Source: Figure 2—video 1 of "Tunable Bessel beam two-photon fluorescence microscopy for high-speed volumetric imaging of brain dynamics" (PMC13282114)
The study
The authors build a two-photon microscope that scans an axially elongated (Bessel) focus, so each 2D frame is a projection of a whole volume, and use it in living mouse brain to image vessels, neurons and microglia.

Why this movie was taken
It is part of the vascular imaging through a cranial window; the neurovascular experiments used the primary visual cortex of awake mice. Grey shows blood vessels, whose contents are labelled with injected fluorescent dextran (rhodamine B or fluorescein; which one is not stated for this movie). All depths of a 1400×1400×150 µm volume are overlaid in one view, so crossing vessels may lie at different depths. Single panel, about 1.9 µm per displayed pixel if the full field is shown; no scale bar. One part is spontaneous activity at 15 volumes/s, the other moving-grating stimulation at 3 volumes/s; the rate and clock are printed bottom right. The top-right inset in the second part shows a grating. Whether the clock restarts between parts is uncertain.

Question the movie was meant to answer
Do the vessels change over time, without stimulation and during moving gratings, and if so which ones, when and how?

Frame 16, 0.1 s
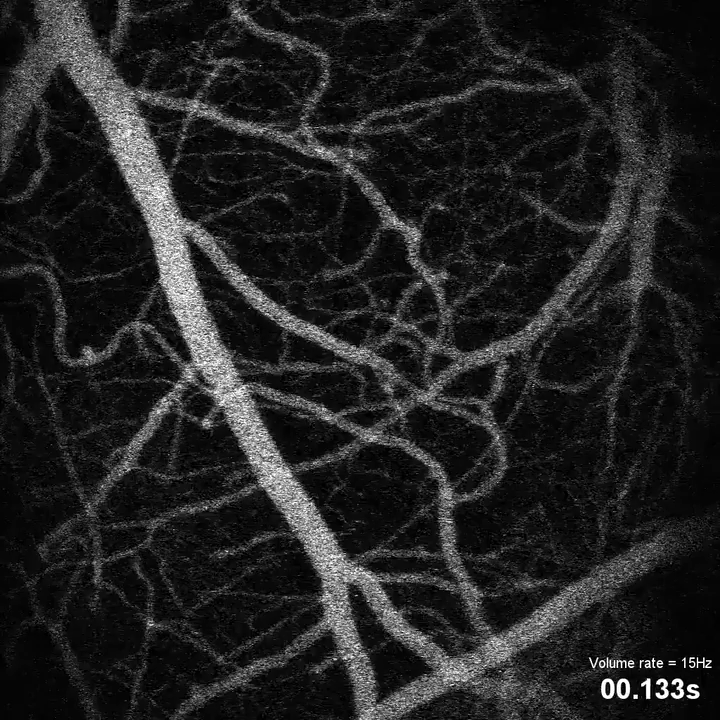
This is the blood supply of the mouse cortical surface, with dextran filling the plasma so that each lumen shows its width. Pial arteries branch over the brain and send arterioles down into capillary beds, and venules drain back to surface veins. Arterial walls carry contractile smooth muscle, which sets the diameter and therefore the flow; vein walls have little and mostly yield passively. In other work, active neurons relax this muscle within about a second or two, and surface arterioles in awake mice also dilate and constrict spontaneously at around 0.1 Hz (PMC7693336). The experiment asks which vessels do this at rest and when gratings drive visual neurons.

At 0.133 s, with no grating shown, the network is in its unstimulated state. The broad straight trunk, 55–65 µm wide and collecting tributaries, is probably a vein, and so may be the long curved vessel, about 32 µm wide at its bend, that tapers inward and crosses the trunk. The likelier arterioles are two winding vessels. One, about 20 µm wide, makes an S-bend, crosses the trunk and arches away on the far side. The other, about 24 µm wide, forks and gives off short stubs with bright ends, probably where branches dive into cortex. A smaller loop seems to link the two. Flow direction, which would settle identity, is not visible, and one frame cannot say whether any vessel is dilated or constricted.

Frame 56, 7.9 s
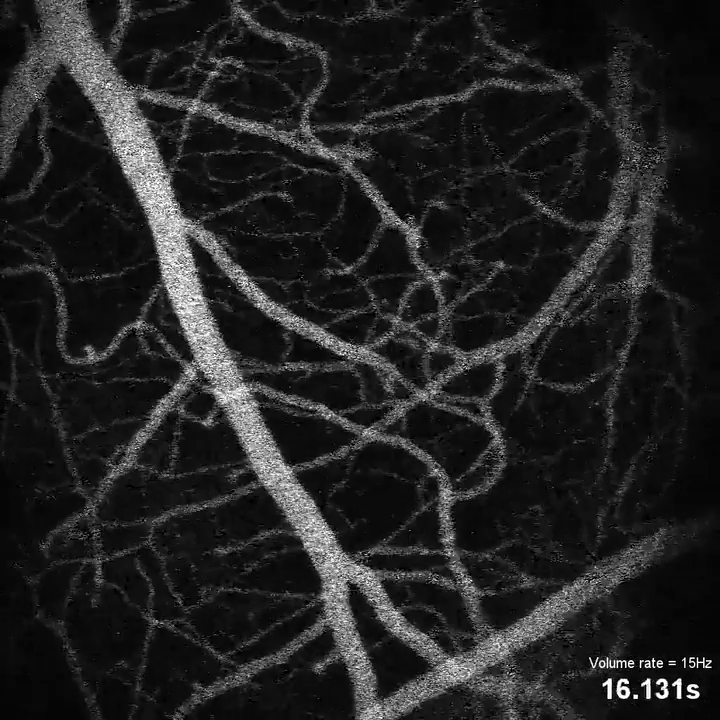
Arterial muscle relaxes and contracts spontaneously over these 16 s of clock time, with no grating to drive it. The S-bend arteriole is about 18 µm wide at 5–6 s, opens to 20.6 µm at 8 s, closes to 16 µm by 12 s, reopens to 19 µm at 14 s and ends near 17 µm. The forked arteriole follows the same course, from about 23 to 25.6 and down to 20.3 µm, and so do the far part of the S-bend arteriole and the linking loop. The total swing, about a quarter of the mean diameter, would change flow resistance strongly. Such synchrony over hundreds of micrometres suggests a signal shared along or delivered to the whole arterial tree.

The trunk stays at 57–58 µm and the curved vessel at 31–32 µm, within a few percent, which supports calling them veins and shows that the arteriolar change is not drift or focus.

The interval of about 6 s between the two dilations is near the pace of vasomotion in other work, but two peaks do not establish a rhythm. The first has no large brain movement beside it.

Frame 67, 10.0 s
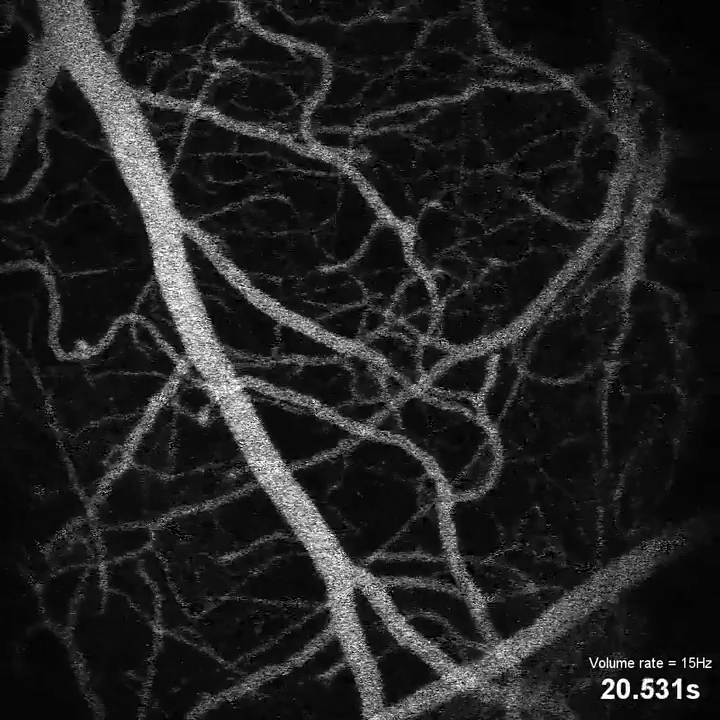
The arterioles dilate strongly during the last 2 s of this 4.4 s interval. From 17 µm at 16 s the S-bend arteriole widens to about 20.4 µm, and the forked arteriole goes from 22 to about 25 µm, a gain of 15–20%. The trunk stays near 58 µm, so the response is arterial.

The brain also moves. Small shifts begin at about 18.9 s and are large by 19.7 and 20.5 s, when the arteriolar crossings and the curved vessel shift 13–17 µm one way while the lower trunk and the large vein it approaches shift about 15 µm the opposite way. The upper trunk barely moves. Tissue moving while the scan passes over it would produce such bands of opposite shift. The widening is not a product of this, because it is also present at 20.1 s, when the shifts are small.

Dilation and movement starting together suggest that the mouse ran or became aroused. In other work, locomotion dilates pial arterioles in somatosensory cortex about 0.6 s after it starts (PMC7556878). Behaviour is not recorded here, so this remains a guess.

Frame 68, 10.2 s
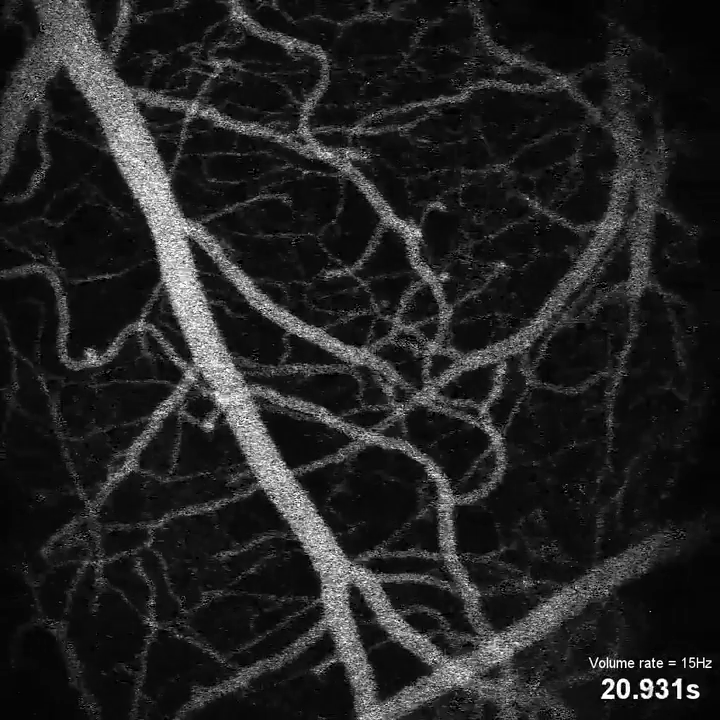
The arterioles remain dilated near their peak while the cortex moves back toward its resting place. The S-bend arteriole is about 20 µm and the forked arteriole about 25–26 µm wide in both volumes, well above their widths 4 s earlier, and the trunk is unchanged at 58 µm. Arterial muscle relaxes and contracts over seconds, so no difference is expected across 0.4 s.

The arteriolar crossings, the curved vessel and the S-bend arteriole shift by about 16–19 µm in one direction, while the lower trunk and the large vein near it shift 12–17 µm the opposite way. Most of the network then lies within a few micrometres of its resting position. Opposing shifts at different heights of the scan fit a brain moved by body motion while the beam sweeps over it, though real tissue distortion could add to them.

The dim outer end of the curved vessel becomes more continuous, so its earlier dimming was probably displacement rather than lost flow.

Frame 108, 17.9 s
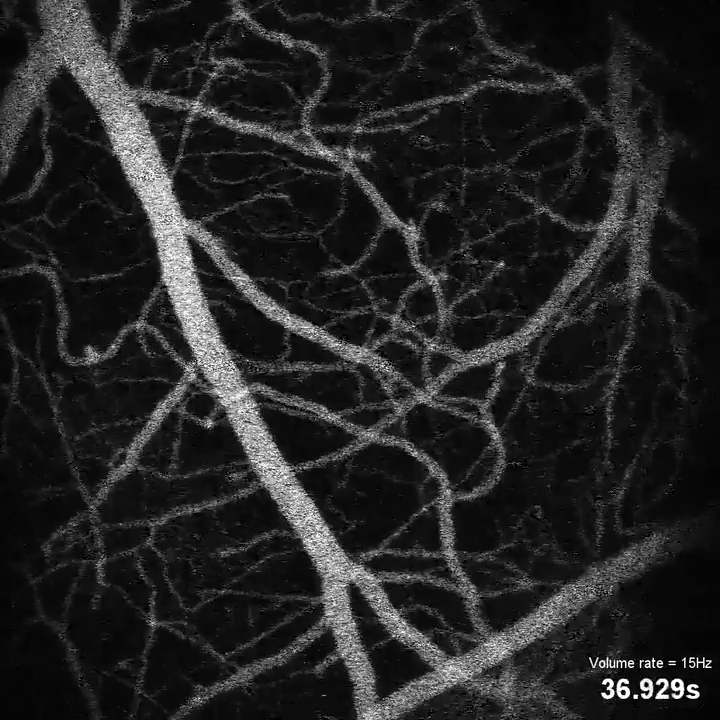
The arterioles constrict after their dilation, overshoot, and recover during these 16 s of clock time. The S-bend arteriole falls from about 20 µm to 16.4 µm and the forked arteriole from 25.5 to 20.8 µm by 25.7 s, narrower than before the dilation began. They return to about 18 and 23 µm by 30–31 s and then hold nearly steady to 37 s. The muscle has therefore contracted actively below its starting tone rather than simply stopped relaxing.

The trunk stays near 57 µm and the curved vessel at 32–33 µm, as expected of veins, which have little muscle. With the brain movement over and the tissue within a few micrometres of its resting place, motion cannot account for the constriction.

The quiet stretch from about 30 to 37 s, with arteriolar changes of only a few percent, shows that the spontaneous activity comes in episodes and is not a continuous rhythm in this short record. Fine capillaries vary in visibility without any lasting loss of plasma.

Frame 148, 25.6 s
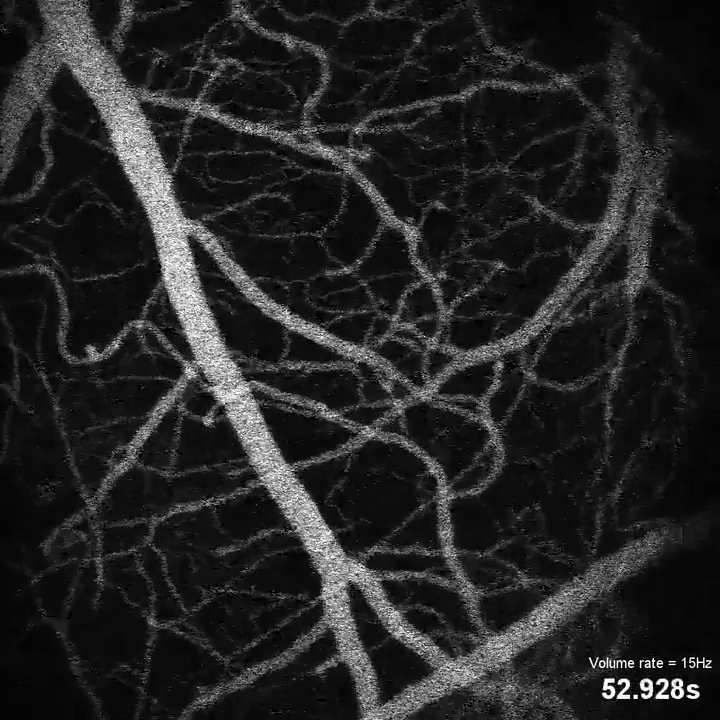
Arterial tone is quieter over these 16 s of clock time, with one modest spontaneous dilation. The S-bend arteriole stays near 17.5 µm until about 43 s, widens to about 19 µm at 45 s together with the forked arteriole, which reaches 23.5 µm, and then narrows. By 51–52 s they are about 16.3 and 21.7 µm. The change is roughly 4% above their usual width and then 4% below, far smaller than the two strong dilations before it, but shared by both arterioles.

The trunk remains at about 57 µm and the curved vessel at 32–33 µm. The cortex stays close to its resting position until the very end, so this small dilation occurs without obvious brain movement, like the one at 8 s.

Spontaneous arteriolar activity in this mouse is therefore irregular: the strong dilations peak about 12 s apart, then more than 20 s pass with only this small one. Some capillaries show brighter or fainter stretches of dextran without any vessel staying dark, which fits noise better than stopped flow.

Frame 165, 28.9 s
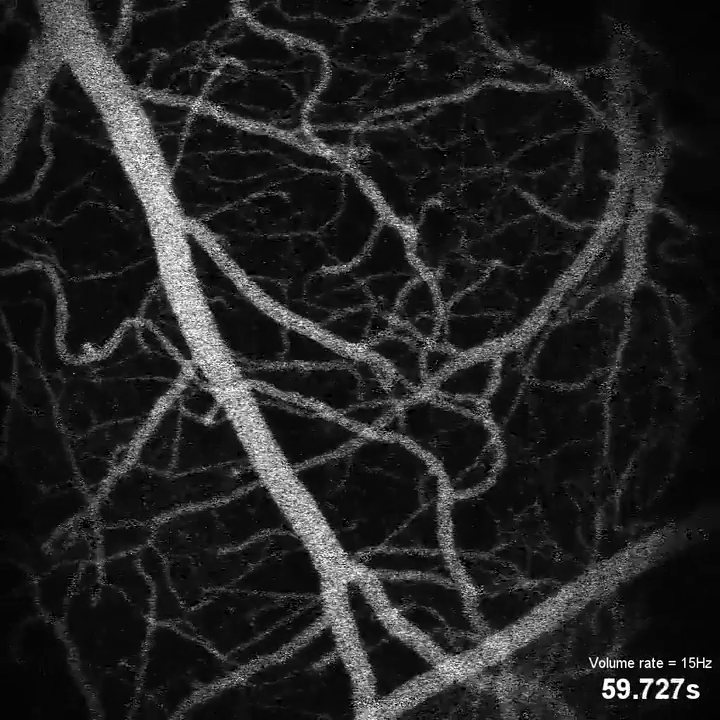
The arterioles make their largest spontaneous dilation of the resting record, and the brain moves again. From about 16 µm at 52 s the S-bend arteriole opens to 20 µm by 55 s, the forked arteriole goes from 21.7 to 25.6 µm, and the far part of the S-bend arteriole reaches 29 µm. They then narrow over about 3 s, and by 59 s the S-bend arteriole is back near 18 µm.

Movement begins at about 53.3 s, as the dilation starts, with shifts averaging about 7 µm and locally reaching 10 µm. Smaller shifts continue at intervals to the end of the record, unlike the single brief jolt near 20 s. The trunk gains only about 2% and the curved vessel stays near 32 µm, so the widening belongs to the arterial tree and is not motion blur.

Two of the three strong dilations have now coincided with brain movement. That suggests running or arousal activating the cortex, and in other work surface arteries in awake mice follow arousal as read from the pupil (PMC7693336). The dilation at 8 s came without obvious movement, so some spontaneous activity needs another trigger.

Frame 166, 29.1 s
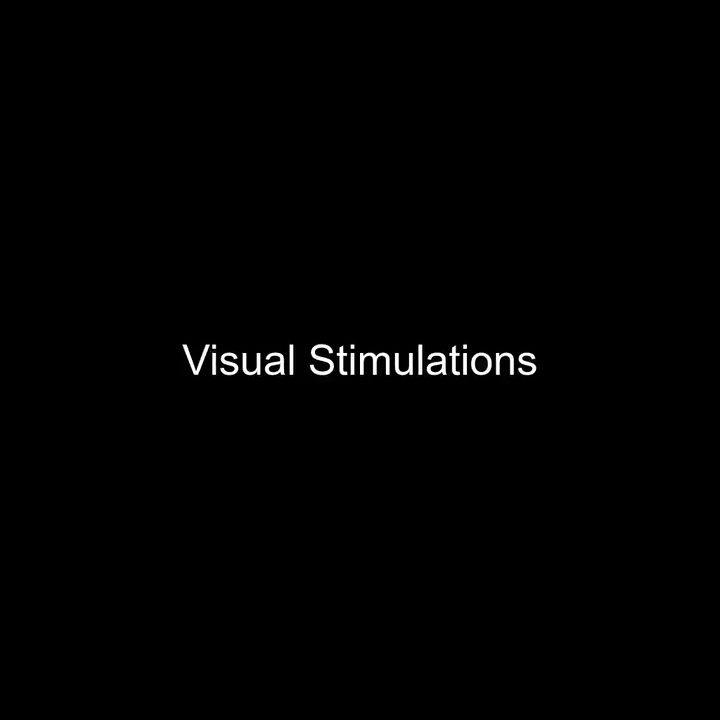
The vessels cannot be seen here: a title card closes the resting record, last seen at 59.7 s on its clock, and introduces visual stimulation. The loss of dextran signal is an edit, not a loss of perfusion, and the real time between the two recordings is unknown. The next part may therefore start from a different arterial tone or tissue position, so its own pre-grating frames, if there are any, are the safer baseline.

In other work, gratings drive visual cortical neurons, whose activity releases signals such as nitric oxide, prostaglandins and potassium. These relax arteriolar smooth muscle, and dilation begins within about a second and peaks a few seconds later, while veins change less and more slowly. Three volumes per second should be enough to follow that. A convincing response here would be widening confined mainly to arterioles, with both walls moving apart and repeating with the grating, unlike the sideways shifts seen at rest.

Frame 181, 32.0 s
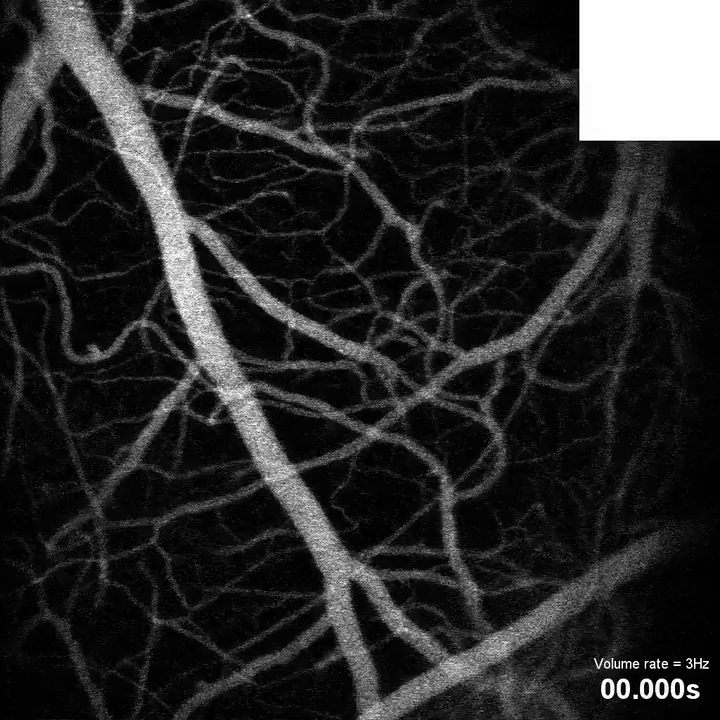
The same cortical network starts a second recording with the grating inset blank, so the visual neurons are not yet being driven by a moving pattern and the arterial muscle should be at its pre-stimulus tone. The clock restarts at zero, so this is a new session, and any difference in calibre from the resting record cannot be credited to stimulation.

The arterioles begin narrow: the S-bend arteriole is about 16.5 µm, the forked arteriole about 21 µm and the far part of the S-bend arteriole about 24 µm wide, close to the most constricted values of the resting record. The muscle is therefore well contracted and has room to relax. The trunk, at 55 µm, and the curved vessel, at 33 µm at its bend, are the venous references.

Dextran outlines fine branches and capillaries more continuously than before. The slower 3 Hz acquisition probably collects more signal per volume, so this is better visibility rather than newly recruited flow.

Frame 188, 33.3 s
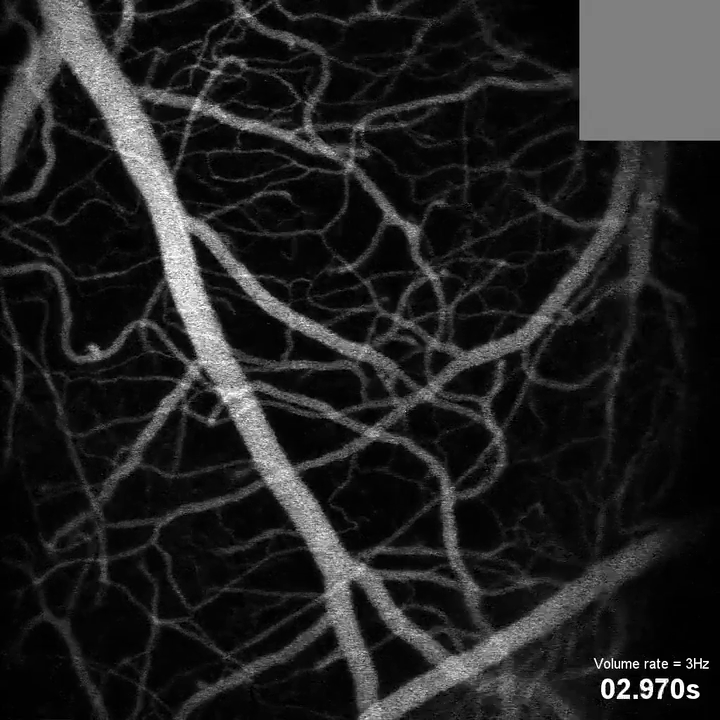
The arterioles hold a narrow, steady tone for the first 3 s of this session, because no moving grating has yet appeared to drive the visual neurons. The S-bend arteriole stays at about 16–17 µm and the forked arteriole at 20–21 µm. The inset has gone from white to a uniform grey, probably the neutral screen used between gratings in such experiments. The single white volume may be only a placeholder; if the mouse really saw that luminance step, it did not dilate these arterioles.

The trunk and the curved vessel keep their widths, and the cortex stays within about a micrometre or two of its place. The muscle therefore shows little spontaneous activity here, which makes these seconds a clean, if short, baseline for the first grating.

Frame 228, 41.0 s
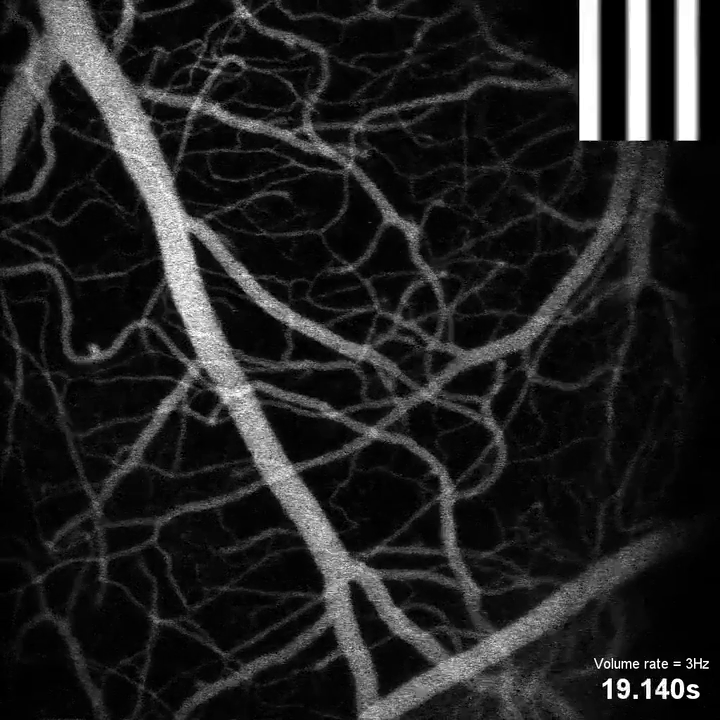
The arterioles dilate in response to the gratings, which is functional hyperaemia: visual neurons become active and arterial muscle relaxes to raise flow. When the horizontal grating appears at about 3.7 s, the S-bend arteriole widens from about 16.3 to 19 µm and the forked arteriole from 20.4 to about 21.6 µm, peaking near 5.3 s. They narrow again to 16.2 and 20.4 µm during the grey screen. The oblique grating at 11.4 s repeats this, to 18.8 and 22.5 µm at 13.4 s, with a return to baseline within about a second of its end. The average gain is 8–10%, reached about 2 s after onset.

The trunk stays at 55 µm and the curved vessel near 32–33 µm, so veins do not share it. Brain shifts stay under about 3 µm, far too small to mimic it.

Dilation peaks while the grating is still on and is already declining before it ends. Sensory-evoked pial dilation of about 7.5%, peaking at 1.3–2 s, is reported in awake mice after whisker stimulation (PMC7481125). The vertical grating has just begun at the end, too recently to judge.

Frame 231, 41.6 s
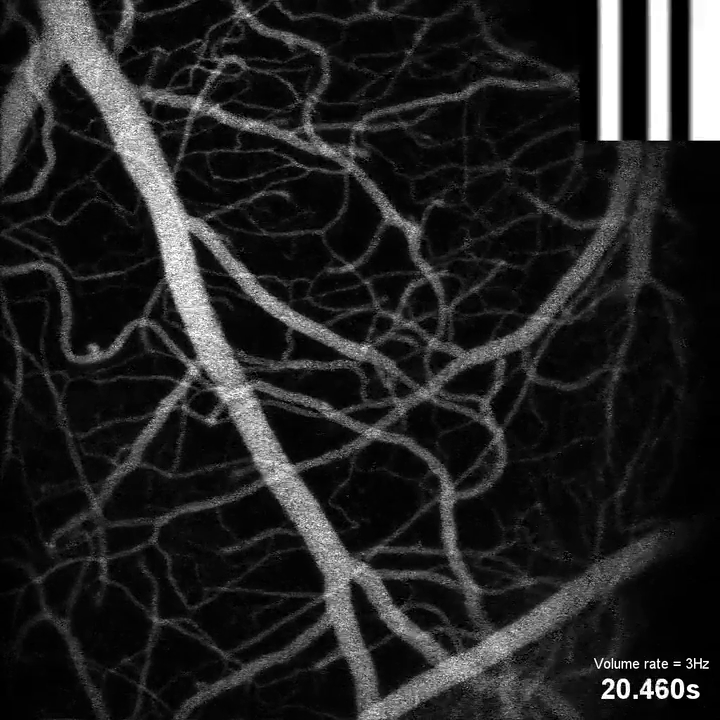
The arterioles begin to respond to the vertical grating, if weakly. Between about 19 and 20.5 s the S-bend arteriole widens from about 17 to 18 µm and the forked arteriole from 21.0 to 21.6 µm. The grating came on at about 18.8 s, so this rise is timed like the responses to the first two gratings, but by the end it is only 2–3%.

The arterioles were already wider at this onset than before the other two gratings, because their tone had drifted up during the grey screen. Muscle that is partly relaxed has less room to relax, which may be one reason for the smaller response. A weaker drive from this orientation is another possibility.

The trunk and the curved vessel keep their widths, and the cortex makes no jolt. The bars change position from volume to volume, so the pattern is moving rather than static.

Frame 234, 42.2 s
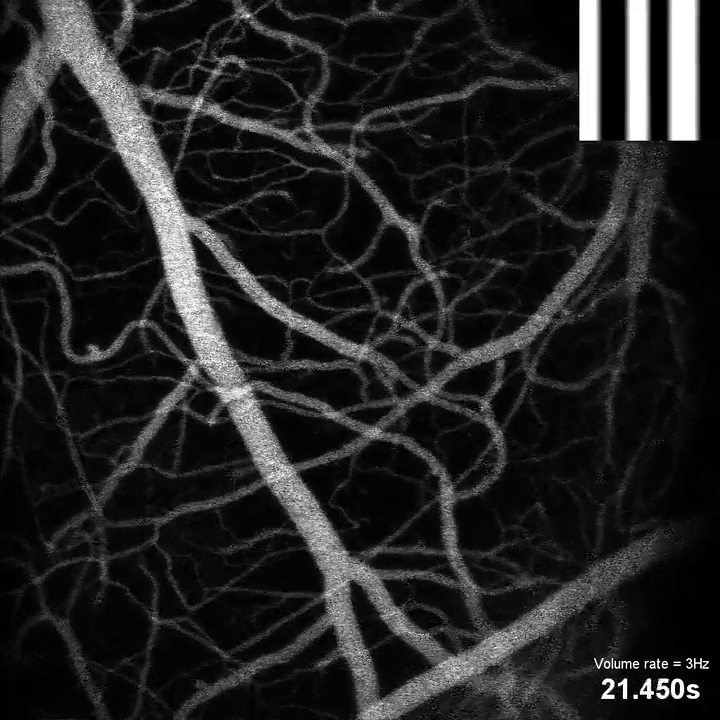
The arteriolar response to the vertical grating reaches its small peak and turns over. The arterioles are about 3% wider than at its onset at 20.8 s, roughly 2 s after it began, and then narrow: the S-bend arteriole goes from 18.3 to about 17.7 µm, while the forked arteriole stays near 21.6 µm. The bars are still moving, so the muscle starts to contract again before the stimulus ends, as it did with the first two gratings.

That early turnover could come from visual neurons adapting to the grating, from a vasoconstrictor signal, or from muscle responding chiefly to stimulus onset. Diameters alone cannot separate these.

The trunk stays at 55 µm and the curved vessel at 32–33 µm. The brief loss of the dark gap beside the curved vessel is not dilation, because neither vessel there widens.

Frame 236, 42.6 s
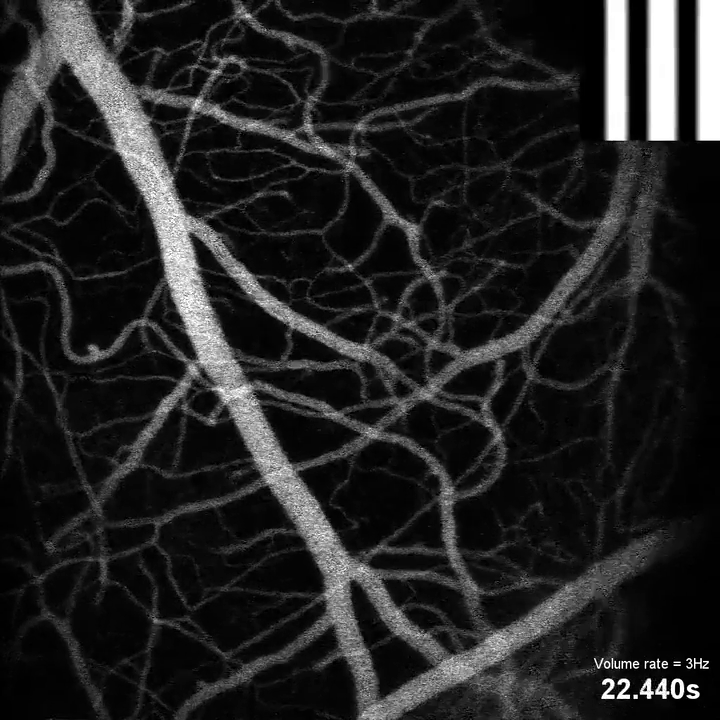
The arterioles constrict while the vertical grating is still moving. Over this 1.0 s the S-bend arteriole narrows from about 17.7 to 16.7 µm and the forked arteriole from 21.6 to 21.0 µm, bringing both to about their width at onset or slightly below. The grating has been on for about 3.6 s, so arterial dilation here is a transient of roughly 2–3 s rather than a plateau that lasts as long as the stimulus.

Supply therefore rises early and is trimmed back quickly, although flow itself is not measured and could stay high for longer through faster blood movement.

The trunk, the curved vessel and its dark gap to the neighbouring vessel hold their places and widths, and the cortex stays still, so the narrowing is confined to the arterial tree.

